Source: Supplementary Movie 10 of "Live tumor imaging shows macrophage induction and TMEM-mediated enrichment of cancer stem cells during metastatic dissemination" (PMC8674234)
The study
The authors use a fluorescent stem-cell biosensor and multiphoton microscopy through implanted windows in live, anaesthetised mice with mammary tumours to study where cancer stem cells are found, how they behave and what regulates them.

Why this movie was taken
It follows an individual tumour cell in a primary tumour grown from human MDA-MB-231 breast cancer cells. Tumour cells carry tdTomato (red, volume marker) and SORE6>GFP (green), a destabilised GFP driven by binding of the stem-cell factors SOX2/OCT4 or their paralogs. Macrophages of the MacBlue host express CFP (probably the cyan cells; the colour key is not given for this file). What the diffuse blue and the large red areas represent is not stated. The two panels appear to show the same field, left without and right with the red channel. The white dotted line outlines the tumour cell. The printed clock, read as h:min:s, runs from 00:00:00 to 01:37:30. No scale bar is visible.

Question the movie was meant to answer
Does the reporter signal of the outlined tumour cell change over time, and does it bear any relation to the cell's encounters with macrophages?

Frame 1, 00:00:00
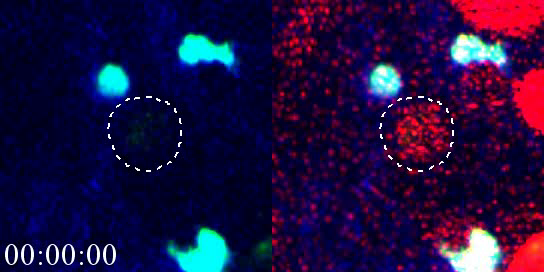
A human breast tumour cell sits here among host macrophages, and the question is whether meeting them shifts it toward a stem-like state. SORE6 drives GFP only when SOX2/OCT4 or their paralogs bind it, and because that GFP is destabilised, the signal follows recent promoter activity rather than accumulated history. A rise would still lag any trigger, since the cell must transcribe, translate and mature the fluorophore. tdTomato serves as the volume marker, which helps separate a true reporter change from the cell moving through the focal plane. The title of the study points to macrophages as inducers, and contact-dependent signalling is a plausible route.

At the start, the outlined cell is close to reporter-negative: it shows grainy, modest tdTomato but only a trace of SORE6>GFP, so the stem programme is probably off or very weak. The presumed CFP macrophages are much brighter. A rounded one lies just outside the outline, very near but not clearly touching the cell; a two-lobed one lies farther off, and a large one with a short protrusion, perhaps probing or migrating, lies beyond the opposite side. Because CFP can spill into the GFP channel, any signal where a macrophage overlaps the cell will need caution. The large, intense red areas may be strongly expressing tumour cells, but this frame cannot establish that.

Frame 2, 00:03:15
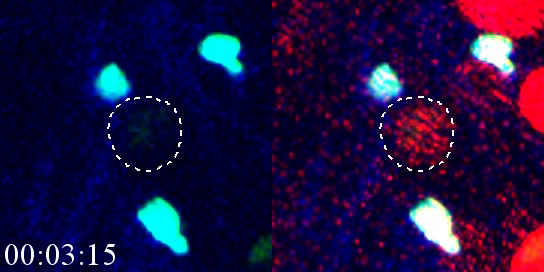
The large macrophage is migrating toward the tumour cell. If it is the same individual, it has covered a good part of the outlined cell's diameter in just over three minutes and now shows a broad front facing that cell and a narrow tail behind. The protrusion I called possibly probing lay on the side it then moved toward, so it was probably part of the leading edge. That shape and pace fit amoeboid crawling, with actin pushing the front and myosin contraction drawing in the rear. Whether a tumour-derived attractant such as CSF1 guides it, or it is simply patrolling, cannot be told from one step.

The two-lobed macrophage has rounded up around a short tail and shifted slightly away, while the nearest one stays beside the outline and only becomes more angular. The tumour cell holds its place, and its trace of SORE6>GFP is unchanged within noise. The approaching macrophage is still separated from it by a clear gap, so this remains a pre-contact baseline on that side.

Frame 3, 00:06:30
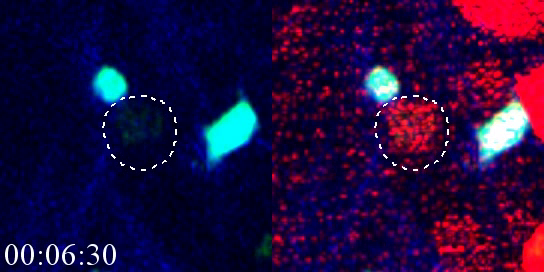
The macrophages here are turning over faster than the sampling can follow. The two more distant ones have gone from their places, and a single large, angular one now lies beside the tumour cell, separated by a gap of about half that cell's diameter. It is more probably the lobed macrophage after moving roughly one cell diameter: optical sections of the same field (the paper's Movie 11) place both in the same planes, whereas the large one had been crawling about 10 µm away in depth. The large one has left the sampled planes, about 20 µm deep, or the field. The drawn-out corners of the new arrival suggest a cell pulled between adhesions or squeezing through matrix; its far end overlaps an intense tdTomato area in this view, which need not mean contact. My earlier reading of a directed approach is therefore weakened: no contact followed on that side, and patrolling fits equally well.

The nearest macrophage has rounded again and stays at the tumour cell's edge, perhaps touching it, with its main body in the same planes as that cell. SORE6>GFP remains a trace, with tdTomato similar, so neighbouring macrophages have not raised the reporter. A few minutes is too short to rule out induction.

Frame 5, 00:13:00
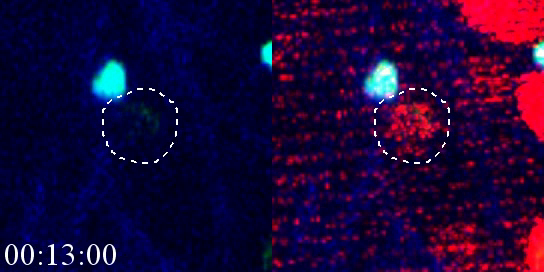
The mobile macrophage makes a pass near the tumour cell and leaves without engaging it, while a second macrophage stays at the tumour cell's edge. By about 00:09:45 the mobile one had spread a broad, pointed front with a faint fringe, probably a thin lamella, and had closed to roughly a quarter of the tumour cell's diameter. By 00:13:00 it is gone from that spot. A macrophage now at the edge of the field, between two intense tdTomato areas, could be the same cell or a newcomer. A brief approach and exit favours scanning over sustained attraction.

The resident macrophage has shifted from round to wedge-shaped, its broad base against the outline. That would suit adhesion to the tumour cell, but the tdTomato-filled body does not fill the outline, so membrane contact is unproven. SORE6>GFP is still a trace, so about 13 minutes of this proximity has brought no detectable induction.

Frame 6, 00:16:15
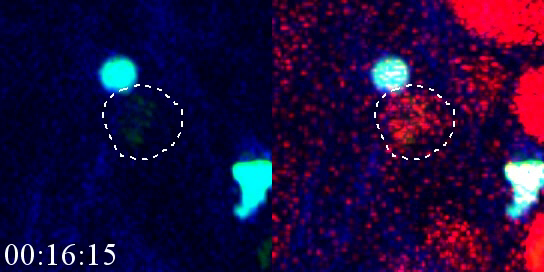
The macrophage at the tumour cell's edge stays in place but keeps remodelling: its wedge has become a smooth sphere that only grazes the outline. Switching repeatedly between round and angular while barely moving suggests cycles of cortical contraction and brief spreading. The loss of the broad base weakens my suggestion of adhesion to the tumour cell.

A second, larger macrophage has entered the gap between two intense tdTomato areas, blunt at one end and tapering at the other, as if crawling along the tumour margin. It may be the one glimpsed at the field edge, now gone from there, or a new arrival. It also gives strong signal in the tdTomato channel, which could mean ingested tumour material, but autofluorescence or spectral overlap in so bright a cell is equally possible.

In the tumour cell, SORE6>GFP is perhaps slightly more widespread, away from the macrophage overlap, while tdTomato stays modest. That is still within noise, so induction is not yet shown.

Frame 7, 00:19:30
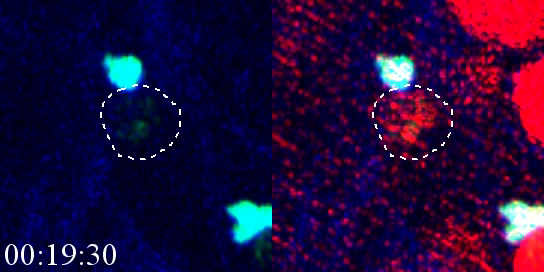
The larger macrophage is crawling along the tumour margin, not toward the outlined cell. It has moved roughly half that cell's diameter in about three minutes and now presses against an intensely tdTomato-positive area. The narrow end I noted earlier points the way it travelled, so it was probably a leading protrusion; the trailing side has since shortened and the cell has become compact and angular, as expected if the rear contracts after the front anchors. That tdTomato area, probably a tumour cell, shows faint GFP that was already there before the macrophage reached it, so this contact did not start it.

The resident macrophage has slid slightly along the outlined cell's edge and put out a small pointed process facing away, perhaps probing or a retracting tail, while its rounded side still meets the outline.

In the outlined cell, SORE6>GFP remains a trace, with a small central patch where tdTomato is also stronger. That matched change suggests a focal shift or noise, not promoter induction.

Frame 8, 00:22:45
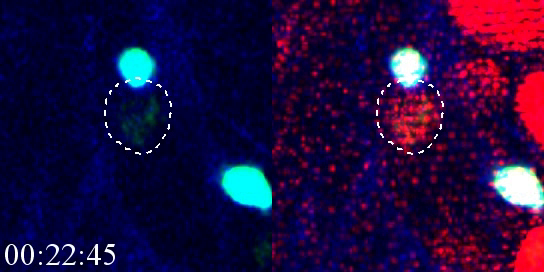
The outlined tumour cell shows its first reporter reading above the early range while the resident macrophage sits against it. SORE6>GFP, now spread more evenly through the body, is about twice its average over the first 13 minutes, whereas tdTomato is little changed from the previous sample. The gain is no weaker on the side away from the macrophage, so CFP spillover is an unlikely source. It is still faint, and one sample cannot separate new promoter activity from fluctuation.

The resident has drawn in its pointed process, rounded up again, and slightly overlaps the outline. Optical sections of the same field (the paper's Movie 11) put both cells in the same planes, so side-by-side contact is more plausible than overlap in depth, although the membranes themselves are not resolved.

A large macrophage again lies in the gap between the tdTomato-positive areas, as a smooth oval with one tapered end. If it is the one that pressed on the tumour margin a sample earlier, it has released its adhesions, contracted its cortex and shifted several micrometres in depth, which fits back-and-forth scanning better than steady crawling; it could also be a second cell. The faint GFP in that tumour area shows no obvious link to the brief contact.

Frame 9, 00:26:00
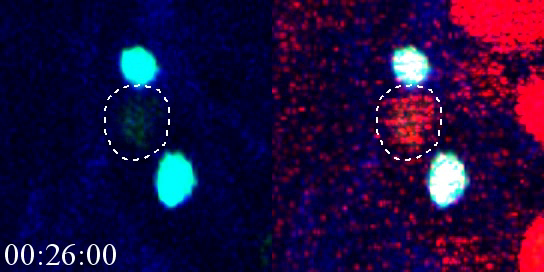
The large macrophage probably leaves the tumour margin and comes up beside the outlined cell. If it is the same individual, it has crossed about one tumour-cell diameter in just over three minutes, stopping a sliver short of the outline on the side opposite the resident macrophage. Optical sections (the paper's Movie 11) place it in the planes it occupied a sample earlier, which supports the match, and show that both macrophages flank the tumour cell at its own depth. Such speed with a smooth, compact body and no long tail suggests contractile, weakly adhesive amoeboid migration. In other work on MacBlue mice, CFP is strong in blood monocytes and lost from most tissue macrophages (PMC4138162), so these could be recently recruited, monocyte-like cells. Its long axis lies across its path, so it may have turned; this could be attraction or another scanning pass.

The resident macrophage no longer overlaps the outline and only grazes it, so any earlier contact was not a lasting, broad attachment. The tumour cell's SORE6>GFP is faint but keeps the small gain of the previous sample, at about twice its early level, with tdTomato only slightly stronger. That gain was present before this second macrophage arrived, so its approach cannot have started it.

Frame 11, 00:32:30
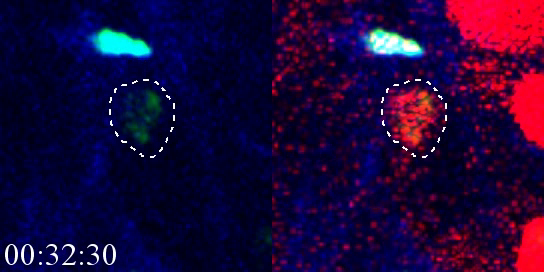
The outlined tumour cell extends its small SORE6 gain as both macrophages disengage. The larger macrophage had gone by 00:29:15, so its close approach was another brief pass rather than lasting attraction. The resident was then oval, its tip at the outline; by 00:32:30 it (if the same cell) has pulled away by about a third of the tumour cell's diameter and stretched into a wedge lying across its former axis. It has probably polarised and begun crawling after half an hour of reshaping in place.

SORE6>GFP first gathers in a small patch on the side away from the resident, then appears in brighter patches across the body, reaching nearly three times its level in the first 13 minutes. With no macrophage overlapping, CFP spillover is an unlikely cause. tdTomato is also somewhat stronger and the cell has become more tapered, so shape and depth may add to the gain. But tdTomato has risen far less than GFP, which favours new reporter. Given reporter lag, a real rise would reflect promoter activation before the macrophages left, perhaps before this movie began.

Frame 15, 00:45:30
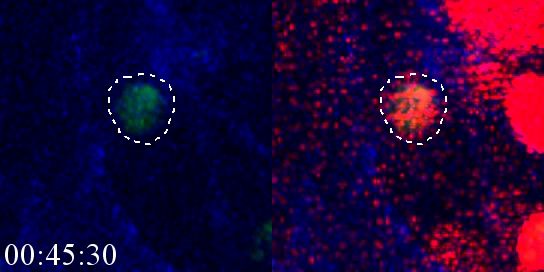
The outlined tumour cell is now building a modest SORE6>GFP signal while no macrophage is beside it. The patchy signal of 00:32:30 eases at 00:35:45 but stays above its early level. From 00:39:00 the reporter climbs again, and by 00:42:15–00:45:30 it fills the body evenly at about five times its starting level. This fits SOX2/OCT4-type factors engaging the promoter, with new GFP outpacing its rapid degradation. Given reporter lag, transcription could have begun while the macrophages were close, but that remains a guess.

tdTomato also becomes denser as the body rounds, but by well under half in this view, so the gain is largely selective for GFP. Summed over optical sections spanning 20 µm (the paper's Movie 11), GFP still rises several times more than tdTomato, so better centring in the focal plane cannot explain it alone.

The resident macrophage dims to a diffuse ghost and disappears by 00:42:15; the sections show it crawling away sideways and about 10 µm to one side in depth. Other macrophages briefly skirt the field edge and are gone from this view by 00:45:30, while a large one spreads at the tumour margin some 10 µm to the opposite side in depth. Neither overlaps the cell, making CFP spillover an unlikely source.

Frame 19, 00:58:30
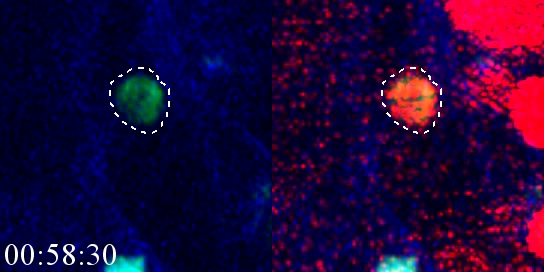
The outlined tumour cell sustains and strengthens its SORE6 activity, so the rise is more than the flicker seen around half an hour. SORE6>GFP roughly holds at 00:48:45, steps up by 00:52:00 and stays up through 00:58:30. Because the GFP is destabilised, holding this level implies continuing synthesis, probably from ongoing SOX2/OCT4-type binding, not leftovers from a brief pulse.

tdTomato also fills the body more densely, but the GFP gain is present when optical sections through the whole cell are added together (the paper's Movie 11), so focus alone is not the cause. The overlay shifts toward GFP on the side facing the tumour areas, hinting at a selective increase, although saturation of the tdTomato display now hides part of that marker's rise.

In this view bright macrophages appear only at the field edge, the current one about two tumour-cell diameters away, so spillover and present contact are unlikely causes. The dim patch beside the tumour margin is the edge of a large, bright macrophage lying about 10 µm away in depth, so a macrophage does remain in the neighbourhood without reaching the cell. Delayed induction by the earlier encounters fits the timing, but so does spontaneous activation.

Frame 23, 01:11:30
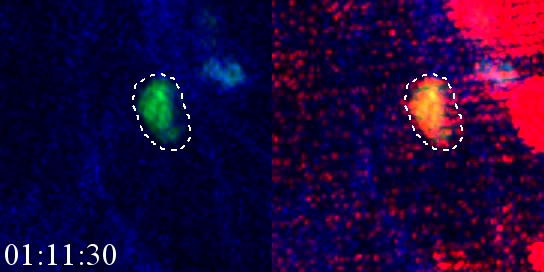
The outlined tumour cell strengthens its SORE6 activity and, late in the interval, also polarises and moves. SORE6>GFP creeps up to 01:05:00, then climbs more clearly at 01:08:15 and 01:11:30, by about a quarter. The overlay shifts from tdTomato-dominated toward GFP, which favours a selective reporter gain over better focus alone, with the caveat that tdTomato is partly at display saturation. Continued SOX2/OCT4-type binding probably keeps synthesis ahead of GFP decay, although the narrower body could also stack more fluorophore in depth.

Over the same minutes the round cell elongates and its body shifts by nearly half its own diameter toward the tumour side, while the neighbouring tumour areas hold position, so it is probably crawling or being pulled rather than drifting with the tissue. A dimmer extension at its forward end may be a protrusion.

The faint patch at the tumour margin nearly vanishes, then returns larger and brighter. Optical sections (the paper's Movie 11) show that the macrophage behind it never leaves: its main body stays about 10 µm beyond the tumour cell's depth and dips a part of itself closer. It remains separated from the tumour cell by a clear gap, and the rise began well before, so it is unlikely to have triggered it.

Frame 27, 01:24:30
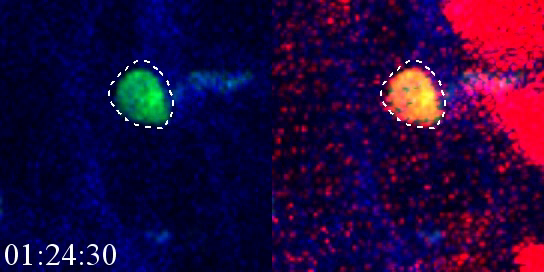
The outlined tumour cell steps up sharply and then holds a high SORE6-active state. Its SORE6>GFP rises by about two-fifths between 01:11:30 and 01:14:45, the largest single step so far, stays there at 01:18:00, dips at 01:21:15 and is back by 01:24:30 as the cell broadens. Summed through depth the signal is nearly flat after the step, so the dip is probably shape and focus, with synthesis balancing GFP decay. tdTomato brightens at the step as well, so a change of cell shape contributes to it. The brighter side faces the macrophage, but a diffusible reporter there more likely reflects cell thickness than local induction.

The macrophage at the tumour margin brightens and extends a tapered process to the outlined cell at 01:14:45–01:18:00, then thins to a dim strand. Optical sections (the paper's Movie 11) place its body some 10–15 µm from the tumour cell's centre in depth and only the process at the tumour cell's near cap, so it may have probed the cell there. Since the reporter was already high and new transcription would need longer to show, this encounter did not start the rise and is too recent to explain the step.

By 01:18:00 the tumour cell has reversed and returned almost to where it was at 01:05:00, then rounds up, so its polarity is brief and its excursion yields no net migration. The dimmer extension I called forward trails this return, as a retracting process would.

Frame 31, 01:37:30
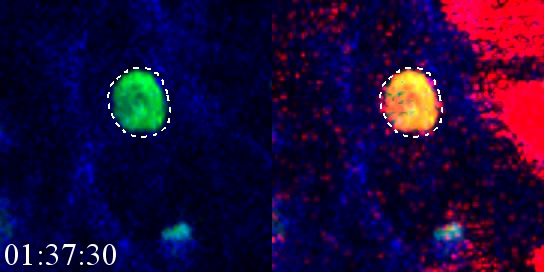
The outlined tumour cell ends the movie in a sustained SORE6-active state, now without a macrophage beside it. SORE6>GFP is slightly weaker at 01:27:45, then recovers to a bright, fairly even fill by 01:34:15–01:37:30. With destabilised GFP, this probably requires continuing SOX2/OCT4-type promoter activity. The cell rounds up and barely moves, so the reporter stays high without sustained migration.

The macrophage at the tumour margin brightens at 01:27:45 as it backs away, then crawls out through the gap between the tdTomato areas and is gone by 01:37:30. The reporter's persistence suggests that its presence was not needed from minute to minute, though lag could hide a later decline. Another macrophage shows up about one and a half tumour-cell diameters away, reshaping and then dimming in this view with little travel; optical sections (the paper's Movie 11) show it still bright a few micrometres off in depth.

Overall, the cell goes from trace to strong SORE6>GFP, and the first small gain came while a macrophage was still against it. That order fits macrophage induction, but with reporter lag the trigger could also predate the movie, and one cell cannot exclude spontaneous activation. The gain persists when the sections are summed, so focus is at most a contributor.

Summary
SORE6 reports stem-like transcription: SOX2/OCT4-type factors drive a destabilised GFP, so signal persists only while synthesis offsets decay, with a lag after promoter activation. Here a tumour cell with modest tdTomato and only a trace of SORE6>GFP starts among mobile macrophages (presumed from CFP). One macrophage stays at its edge for about half an hour, repeatedly rounding and spreading, and optical sections of the same field (the paper's Movie 11) show the two at the same depth. Others make short passes, including a close approach at 00:26:00 that leaves the tumour cell flanked by two macrophages. SORE6>GFP first exceeds its early range at 00:22:45, at about twice its starting level, with the resident macrophage still against the cell. Both macrophages have withdrawn by 00:32:30. The reporter then climbs to about five times its start by 00:42:15–00:45:30, is higher by 00:52:00–00:58:30, rises again at 01:08:15 and steps up most sharply at 01:14:45. It then stays high to 01:37:30, implying continuing promoter activity. A later macrophage extends a process to the cell's near cap around 01:14:45–01:18:00 and then departs without loss of signal. tdTomato also becomes denser, so shape or optical conditions probably contribute to the apparent gain.

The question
The movie answers partly. The reporter signal does change: SORE6>GFP is a trace at 00:00:00 and 00:13:00, faintly raised at 00:26:00, evident at 00:58:30 and strong at 01:37:30. GFP rises many-fold and tdTomato much less, and both hold when sections spanning 20 µm are summed, so focus alone cannot explain the change; tdTomato saturation still prevents a firm ratio. The small first gain appears during prolonged macrophage proximity and probable contact, and most of the increase builds after those macrophages leave, as reporter lag would predict. CFP spillover is unlikely, since the gain is not concentrated beside the macrophage and continues without one. In other work macrophage contact induces the invasive isoform MenaINV in breast cancer cells, with Notch1 and NF-κB signalling cooperating (PMC10080980), so a contact signal is plausible. The temporal relation is therefore clear, but causation is not: membranes are unresolved, promoter activation could predate the movie, and a single cell without a macrophage-free control cannot exclude spontaneous activation. Macrophages may also be missed: in another MacBlue tumour model only about 10% of F4/80-positive tumour macrophages carried CFP (PMC4138162).

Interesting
First, one macrophage lingers and reshapes beside the tumour cell while others scan past. This may reflect two functional states, or one population sampled briefly. I am confident of the behaviours but not of distinct states. Faster volumetric tracking with monocyte and macrophage markers could test this.

Second, between 01:05:00 and 01:18:00 the tumour cell elongates, shifts by nearly half its body diameter while the tumour areas hold still, then returns almost to its starting place and rounds up, all with the reporter already high. Stem-like activation may accompany exploratory cytoskeletal activity without net migration, or the cell may have been tugged by unseen neighbours. I am confident of the excursion but not of its cause. An actin marker with myosin inhibition, compared between reporter-high and reporter-low cells, would help.

Third, macrophages give strong signal in the tdTomato channel, including one at 00:16:15 near the tumour margin. They may carry ingested tumour material, but autofluorescence or spectral overlap is equally plausible. Confidence is low. Spectral unmixing, tdTomato-negative tumours in MacBlue hosts and sorting for intracellular tdTomato would separate these explanations.

